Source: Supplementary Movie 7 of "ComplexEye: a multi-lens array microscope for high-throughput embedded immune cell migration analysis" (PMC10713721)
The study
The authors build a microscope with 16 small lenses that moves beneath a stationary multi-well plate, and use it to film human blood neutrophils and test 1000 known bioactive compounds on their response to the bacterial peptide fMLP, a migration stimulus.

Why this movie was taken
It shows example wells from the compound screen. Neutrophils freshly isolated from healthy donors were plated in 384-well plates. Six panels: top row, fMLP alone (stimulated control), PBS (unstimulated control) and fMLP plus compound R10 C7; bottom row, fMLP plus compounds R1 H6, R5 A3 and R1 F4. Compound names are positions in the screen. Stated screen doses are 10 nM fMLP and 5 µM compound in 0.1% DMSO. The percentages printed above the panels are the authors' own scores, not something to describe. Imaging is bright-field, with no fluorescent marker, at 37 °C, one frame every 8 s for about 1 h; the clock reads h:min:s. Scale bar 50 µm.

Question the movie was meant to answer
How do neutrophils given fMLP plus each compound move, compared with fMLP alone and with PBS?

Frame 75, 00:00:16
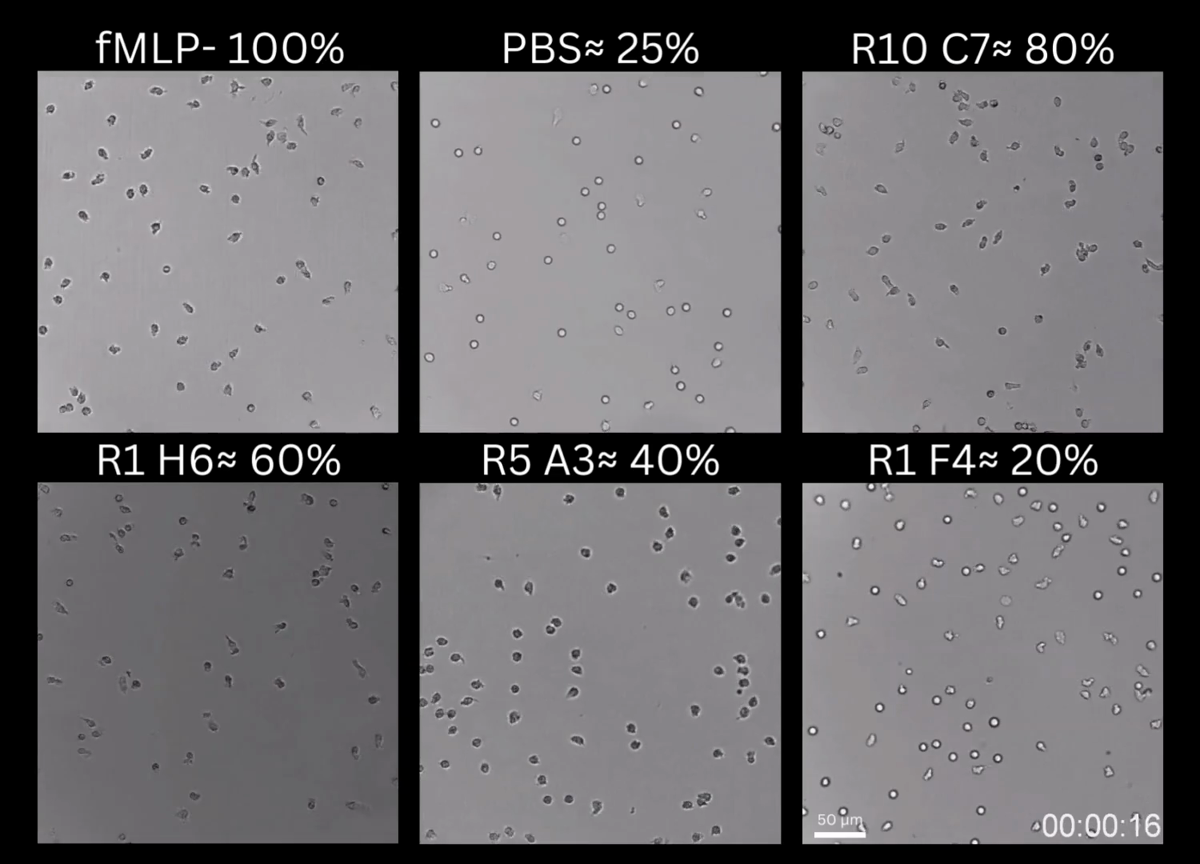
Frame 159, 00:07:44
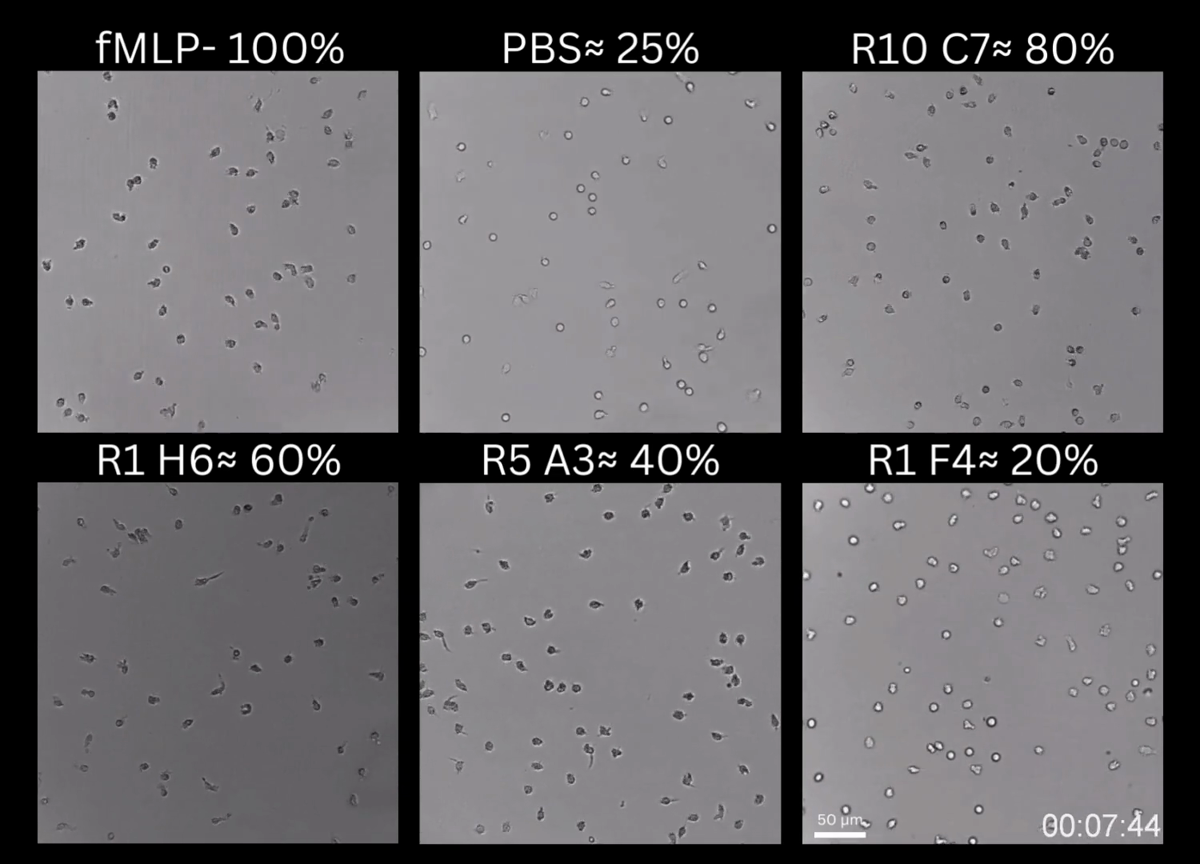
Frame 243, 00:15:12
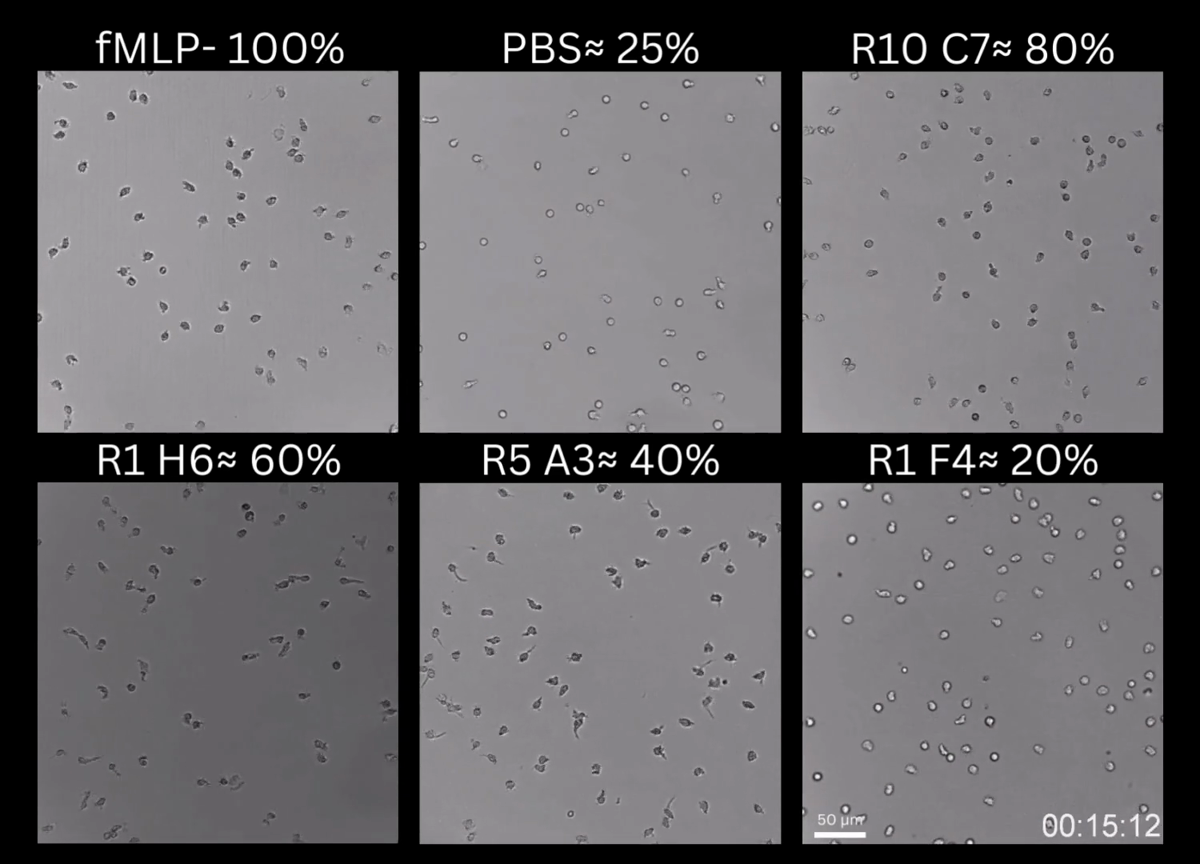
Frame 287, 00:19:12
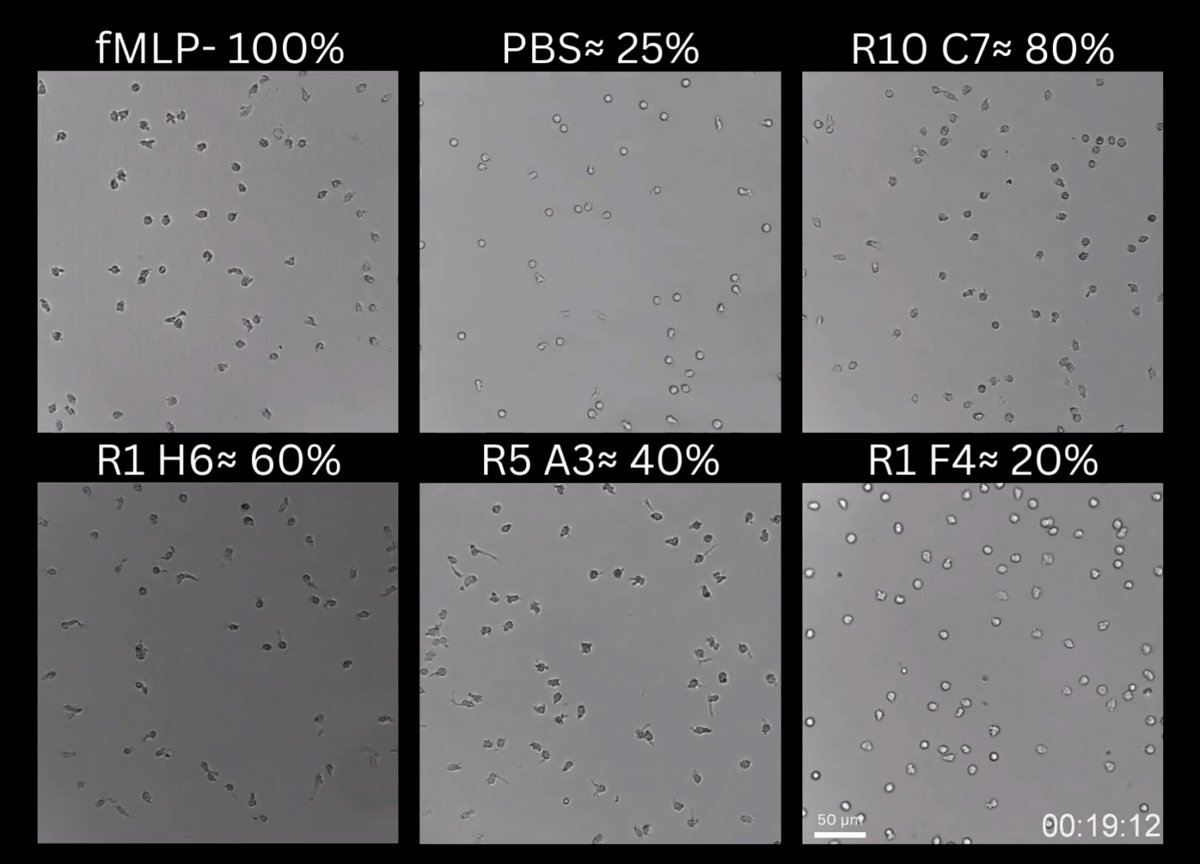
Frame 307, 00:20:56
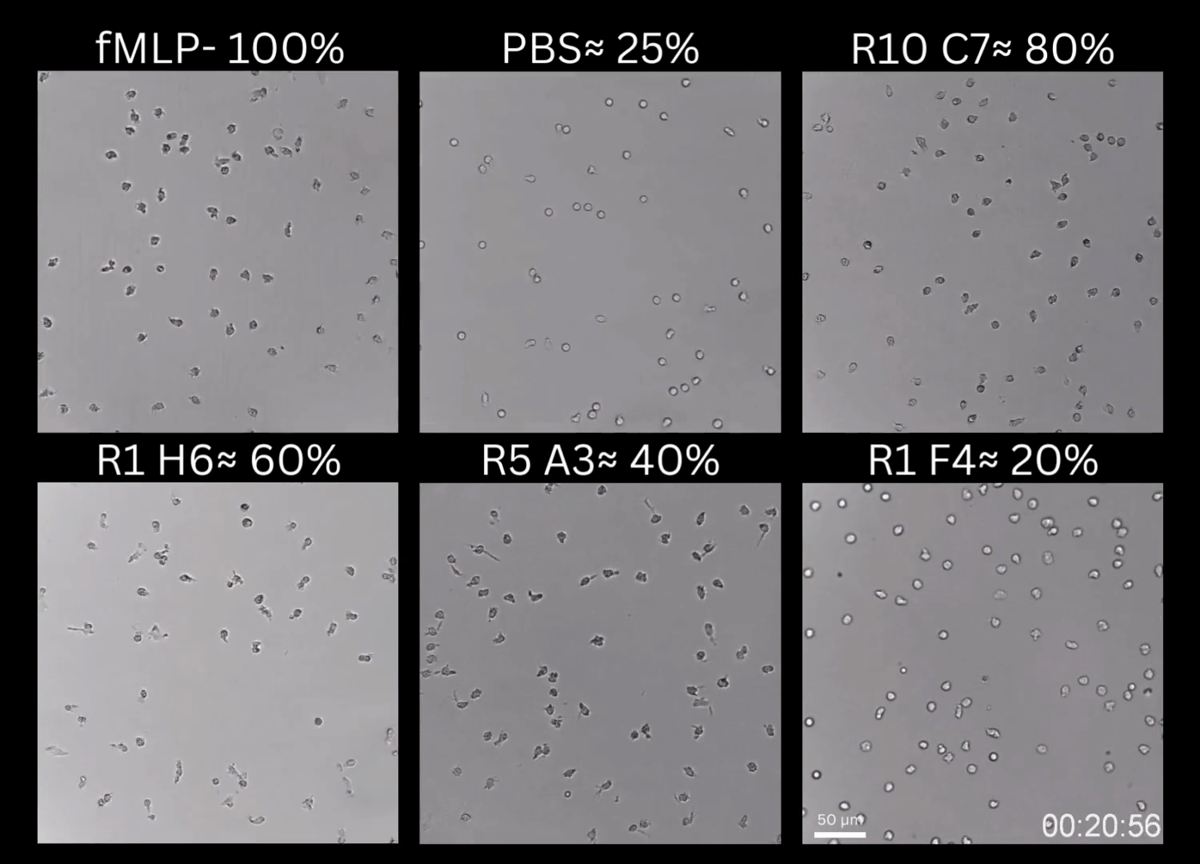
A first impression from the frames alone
R10 C7 cells are polarised but parked at first, then gradually recover near-fMLP travel. Seen: R10 C7 cells have broken symmetry at clock zero, but only about three in ten move more than 6 µm in two minutes. This rises to about half and then nearly three in five by 38 min, and the parked row disperses. Inference: symmetry breaking and net travel are separated early on, and the block then wears off through compound loss, metabolism, adhesion change or signalling adaptation. The trend is opposite to R5 A3, which travels more than R10 C7 early and far less late, so ranking wells by a time average would hide a reversal.

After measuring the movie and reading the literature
Slowed neutrophils speed up again within an hour
In one drug-treated well, human neutrophils start out elongated but barely travelling and then move more and more over the hour, approaching but not reaching untreated stimulated cells; a second drug well does the opposite, so one average score per well hides both changes, and the cause is untested.

The causal tests could not be run: there is one R10 C7 well, no identified control from its own round, and no named target. What follows is a description of that well.

Neutrophils given fMLP normally elongate and crawl. In R10 C7 they do the first at once and the second later. In the first minute 42% of detections are elongated, against 29% in fMLP and 6% in PBS, although touching cells may inflate this. Only about three in ten travel more than 6 µm in two minutes. That fraction stays low for 12-15 min, reaches 0.58 by 25-30 min and ends near 0.69; mean speed rises from 4.9 to 8.8 µm/min. fMLP, after a small early rise, is flat at 0.72-0.82 and 11-12 µm/min, so R10 C7 approaches it without reaching it.

The rise is not a tracking product. Cell area vacated in two minutes, measured without tracks, rises from 0.49 to 0.77 against about 0.85 for fMLP. Isolated cells and 4 of 4 half-fields show it, and drift is too small. Of 21 cells followed through both 10-20 and 30-40 min, 16 sped up and 5 slowed, but only 4 at least doubled.

Cells mostly keep going for longer. The chance that a moving cell parks falls from 0.40 to 0.14, and movers' steps lengthen from 11 to 16 µm. The chance that a parked cell starts barely moves, 0.18 to 0.25, about half of fMLP. A parked group remains, and the upper-right row does not disperse.

R5 A3 does the reverse, from 0.75 to nearly zero, and the two wells cross at about 20-25 min. An hourly mean hides both histories. The paper shows only such means: a square in Fig. 4b and a bar in Supplementary Fig. 6a. R10 C7 was not among the 17 hits taken to validation.

Several results count against a simple compound story. R1 H6, a different compound in round 1, also doubles its mean speed, although the fraction moving levels off within 10 min. Rows C-D of round 10 are pale as a block, and C5, C7 and D4 are all listed as mildly slow. A local dispensing, settling or warm-up delay is nearly as likely as a fading drug effect. Receptor adaptation alone is unlikely, because none of three independent fMLP wells shows a comparable rise.

The first decisive test is to track the deposited round 10 movies: neighbouring wells and that round's fMLP and fMLP+DMSO controls. Next would be the identified compound in replicate, re-dosed at 30 min.

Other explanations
1. Plate-region, dispensing, settling or warm-up effect (about 0.4). For: R10 rows C-D are pale as a block in Fig. 4b; Supplementary Fig. 6a lists R10 C5, C7 and D4 together as mildly slow; R1 H6 also speeds up, and fMLP, PBS and R5 A3 rise briefly at the start. Against: those brief rises are small and over by 15 min; cells were already elongated at clock zero. Slow neighbours could instead be related compounds. Untested: deposited round 10 movies.
2. DMSO vehicle or donor (about 0.1). Other compound wells carry DMSO without this time course, but are other rounds or donors.
3. fMLP receptor desensitisation and recovery alone (about 0.03). Should appear in fMLP wells; 0 of 3 independent fMLP wells show it.
4. Tracking, focus, drift or crowding artefact (about 0.02). Contradicted by checks.
5. Turnover: fast cells entering, parked cells leaving. The 21 followed cells rise by about the same factor (1.4) as the population between 10-20 and 30-40 min, so turnover is not needed, but long tracks favour slow cells and it is not excluded.

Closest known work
PMC10713721 (opened): nearest; same well, one-hour mean only. Left as new: the within-hour rise and its crossing with R5 A3, in one well.
PMC2518103 (passages opened): HL-60 neutrophils in uniform fMLP polarise and migrate; actin drugs stop migration, leaving only transient protrusions. Similar in separating protrusion from travel; no recovery from a drug block in the passages read.
PMC6856356 (abstract only): receptor desensitisation and neutrophil dispersal in zebrafish; no compound.
PMC7824814 (abstract only): GRKs in leukocyte migration, a possible adaptation route.
PMC7752906 (abstract only): time-resolved compound screening of schistosome larvae.
Seven searches gave no paper describing this pattern in fMLP-treated neutrophils; they cover openly licensed titles and abstracts only. That drug effects can fade within an hour is established general knowledge.

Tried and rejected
Drift or jitter, crowding (isolated cells), spatial unevenness (half-fields) and tracker bias (mask overlap, with fMLP as positive and R1 F4 as negative case) were tested and do not explain the rise. A warm-up common to all wells was tested: it is at most a small early component, while a local one is not excluded. Simple switch-on of parked cells is not the main change. Repeated video frames, about one kept frame in fifteen, fall too sparsely to matter. Not done: elongation in isolated cells only; Movie 9 and Movie 4 were viewed, not measured.

